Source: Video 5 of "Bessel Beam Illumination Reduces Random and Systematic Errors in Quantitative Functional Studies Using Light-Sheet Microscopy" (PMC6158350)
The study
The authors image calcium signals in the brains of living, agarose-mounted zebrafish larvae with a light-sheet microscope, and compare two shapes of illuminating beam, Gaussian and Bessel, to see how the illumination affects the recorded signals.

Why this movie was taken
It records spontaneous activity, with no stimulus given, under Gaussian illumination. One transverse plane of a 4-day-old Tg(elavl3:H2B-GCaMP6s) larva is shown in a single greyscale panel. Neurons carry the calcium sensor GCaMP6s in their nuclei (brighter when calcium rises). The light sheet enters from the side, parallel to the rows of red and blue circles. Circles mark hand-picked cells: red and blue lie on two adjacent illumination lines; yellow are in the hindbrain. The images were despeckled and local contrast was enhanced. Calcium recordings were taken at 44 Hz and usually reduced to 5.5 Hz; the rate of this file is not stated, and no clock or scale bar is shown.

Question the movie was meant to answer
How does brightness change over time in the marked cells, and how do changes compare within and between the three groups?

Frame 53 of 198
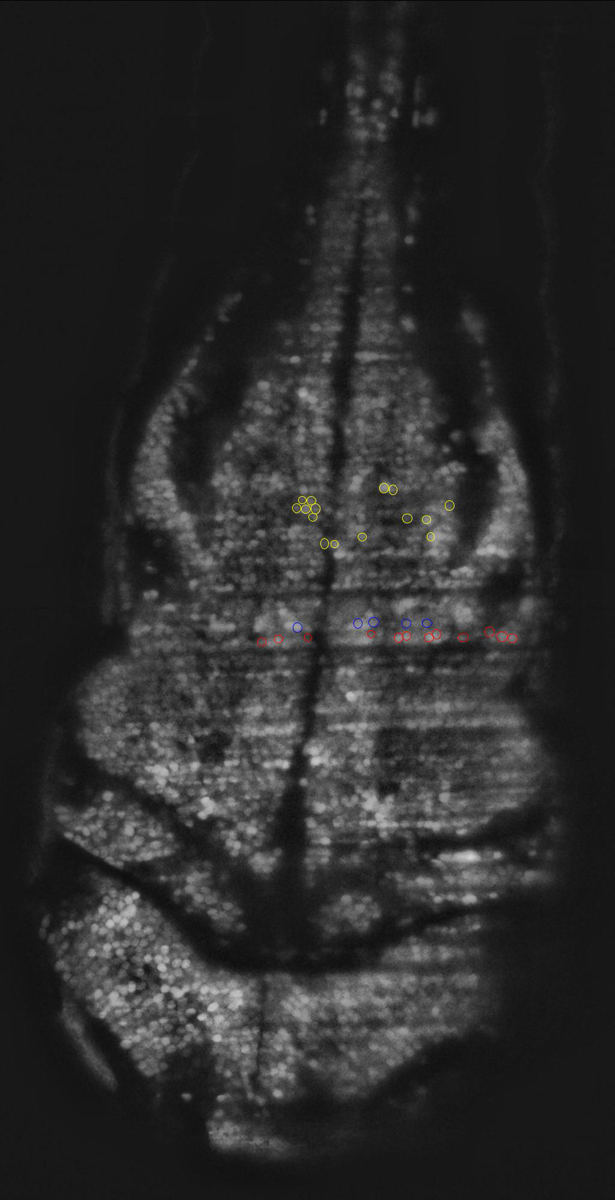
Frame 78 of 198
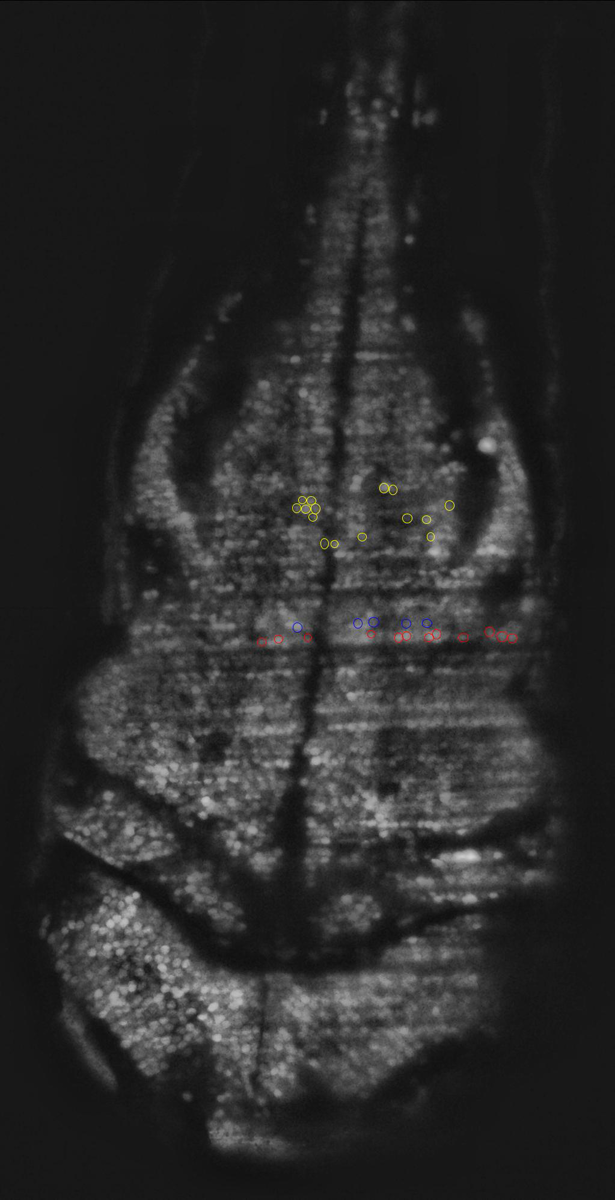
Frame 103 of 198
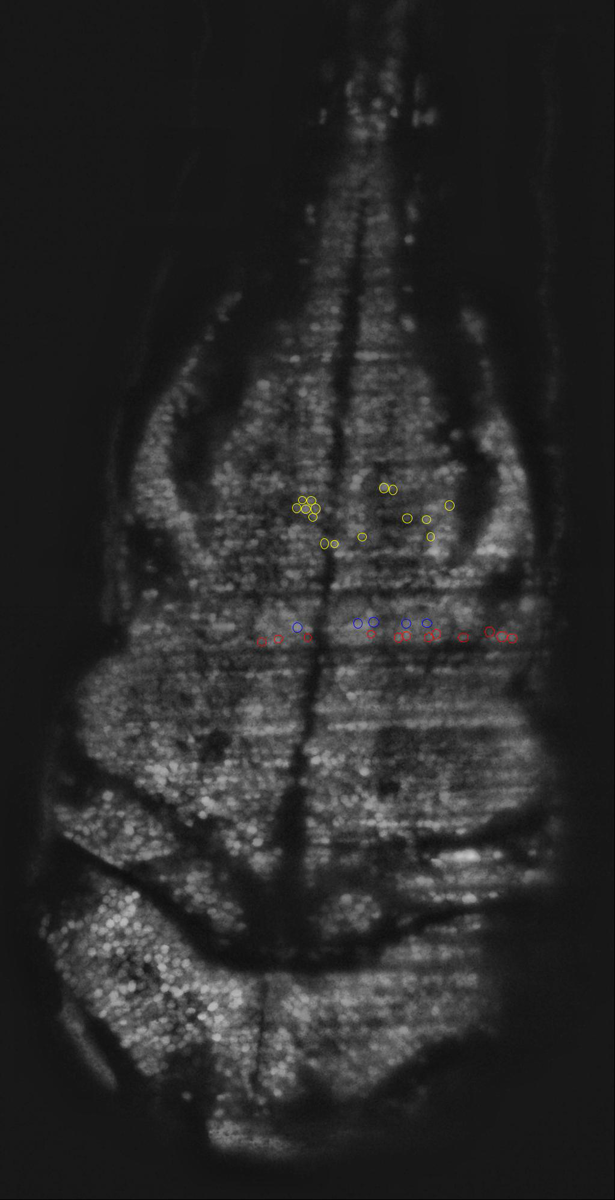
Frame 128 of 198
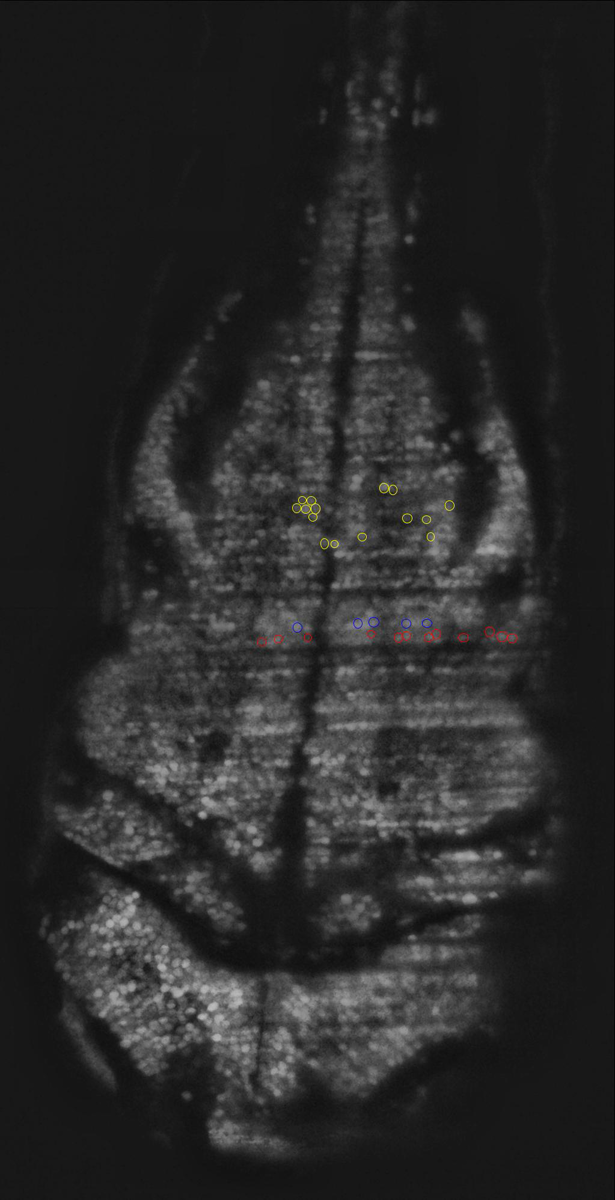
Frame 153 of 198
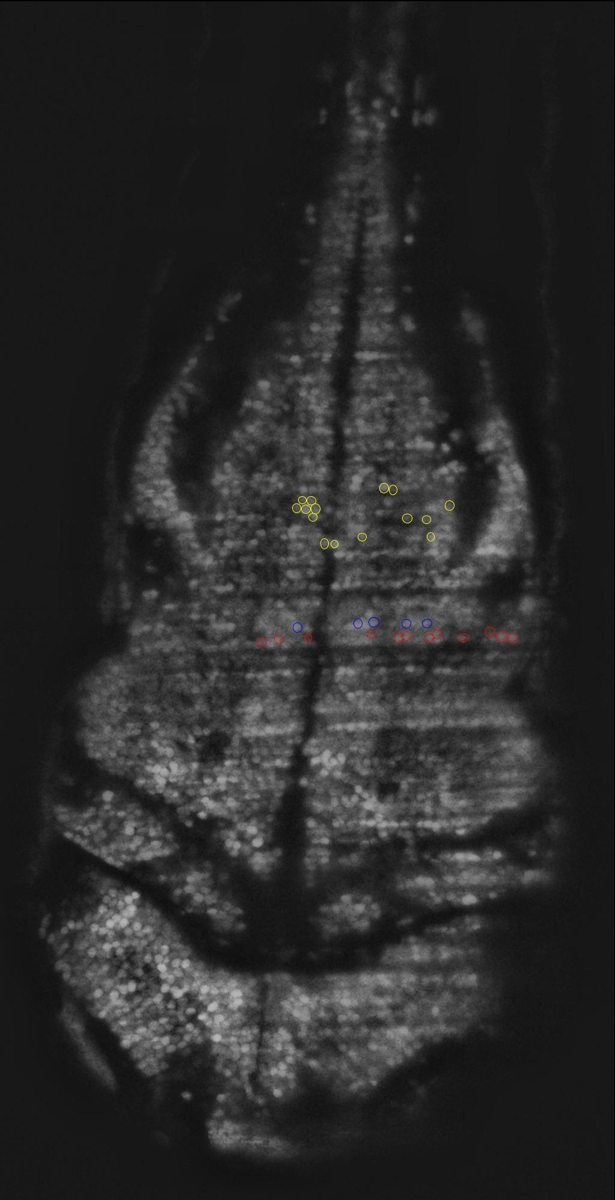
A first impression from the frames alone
A large burst is followed by a silent gap and then by repeated small bursts in the same ensemble. Seen: no clear shared pulse occurs between the decline of the first burst (about frame 50) and about frame 87. Small shared pulses then peak near 87, 100, 112, 129, 138, 153, 175 and 196. The gap is longer than any later interval, and the last two intervals (about 22 and 21 frames) are longer than the earlier ones (about 9-17). Inference: a strong burst may leave the network depressed (transmitter depletion, after-hyperpolarization or inhibition), after which it recovers into a mode of small bursts. A change of behavioural state or adaptation to the light are alternatives. One large burst is too few to establish the rule.

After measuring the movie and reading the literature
Big nerve-cell burst, short lull, then small pulses
In one young zebrafish, spinal and hindbrain cells fire one long strong burst, fall quiet for a few seconds and then give eight weaker shared events, but the spinal cord restarts well before the reported end of the lull, and one burst close to light switch-on cannot show that the burst caused the lull.

The cause of the lull cannot be tested here: there is one burst, one larva, no tail or nerve recording, and no second recording that would serve as a control.

What is seen is a young zebrafish, held in agarose, with one long, strong wave of calcium activity in its spinal cord and medial hindbrain, a lull, and eight weaker shared events. Of 835 nuclei, 107 follow the marked central cell, 41 of them spinal and 60 in the hindbrain. Some shuffled comparisons also gave high counts, probably because the pulses are nearly regular, but unselected left and right spinal nuclei agree almost perfectly. Background and image shifts do not explain the pulses.

Three details need changing. First, the ensemble is not silent until frame 87. Spinal drive resumes near frame 69; with the fading burst subtracted, 32 of 41 spinal nuclei are up at frames 72-80, against none in a quiet window. Hindbrain nuclei show no clear restart then (16 of 60 against 11 of 60), though 30 of 60 are up by 83-87. Second, the event ending the spinal lull is the largest later one, so recovery does not begin with small bursts. Third, the hindbrain joins strongly at only four of eight events by one measure. The lull remains the longest silent gap except for a tie under the shortest assumed sensor decay. Small hindbrain pulses could have been missed.

Did the burst cause the lull? Event size correlates with time to the next onset, but not with the silent gap, and peak size also follows the gap before. Seven or eight events, several uncorrected tests and contrast-enhanced images make this weak. Chance alone would put the longest of eight gaps after the burst one time in eight.

Light matters too. In tissue outside the burst, 181 of 215 blocks fade in the first frames, against 41-91 at later times. I infer that the file starts close to light-on, with the burst in roughly the first seven to nine seconds if the rate is 5.5 Hz. Fitted time constants agree in only two of five regions, and spinal cells are already bright at frame 1, so light need not have started the burst.

The paper plots repeated transients of these cells (Fig. 4i) and correlations (Figs. 4j, S6, S7) but describes no burst and lull. Video 6 is the same recording, and Videos 1 and 2 belong to a tricaine experiment. Weaker motor output after strong output is established in tadpoles and embryonic cord. This is a single case of a familiar pattern, cause unknown.

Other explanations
1. Depression caused by the burst (sodium pump, transmitter depletion, inhibition), about 20%. For: the longest lull follows the largest of 9 events; event peak size correlates with the next onset interval (Spearman 0.87, n=7, p=0.01; integral 0.76, p=0.046). Against: size does not predict the silent gap (peak 0.39, p=0.38; integral 0.32, p=0.48; without the first event 0.60, p=0.21); onset intervals include the event's own length; peak size also tracks the preceding gap (0.86, n=8, p=0.007; 0.79 without the first, p=0.04), though integral does not (0.55, p=0.16); and the first event after the lull is the largest. Uncorrected for several comparisons.
2. Chance spacing, about 15%: the longest of 8 gaps falls after the burst by luck with probability 1/8. One burst cannot exclude it.
3. Optical or display artefact, below 5%: signal is confined to midline cells and background, rostral tissue and shifts do not show it. Local contrast enhancement does make size ratios unreliable, including the size-interval tests.
4. Activity hidden under the burst's decline: partly true. The spinal restart at 69 was missed by the first reader; weak hindbrain events cannot be excluded.

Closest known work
Nearest: PMC4635428 (opened), frog tadpole: a second swim episode within about 30 s is shorter and slower, and a longer first episode shortens the second, through a sodium-pump hyperpolarization. Same: weaker motor output after strong output. Differs: evoked, repeated pairs with electrodes; here one calcium burst in one zebrafish. PMC9616794 (opened): same mechanism and its modulators. PMC3625830 (opened): review; post-episode depression and recovery set intervals in embryonic cord. PMC6134141 (opened): hindbrain cells, including a medial stripe, locked to swim bouts in restrained zebrafish; the passages read describe no burst-then-lull. PMC3620503 (opened): light-sheet imaging of spontaneous activity; 488 nm is visible to the fish, which is expected to habituate rapidly. PMC5466685 (abstract only): sequencing of spontaneous swims. Left as new: only the single zebrafish example, and the earlier spinal than hindbrain restart seen once.

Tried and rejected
Motion and global or background pulsing as the source of the pulses. Moderate pulses hidden at frames 43-64. Lengthening intervals (no clear trend). Size predicting the silent gap (no). Hindbrain restart at 72-80 (16 of 60 against 11 of 60 in the quiet window). Videos 1, 2 and 6 as independent tests. Locating the burst in Fig. 4i.

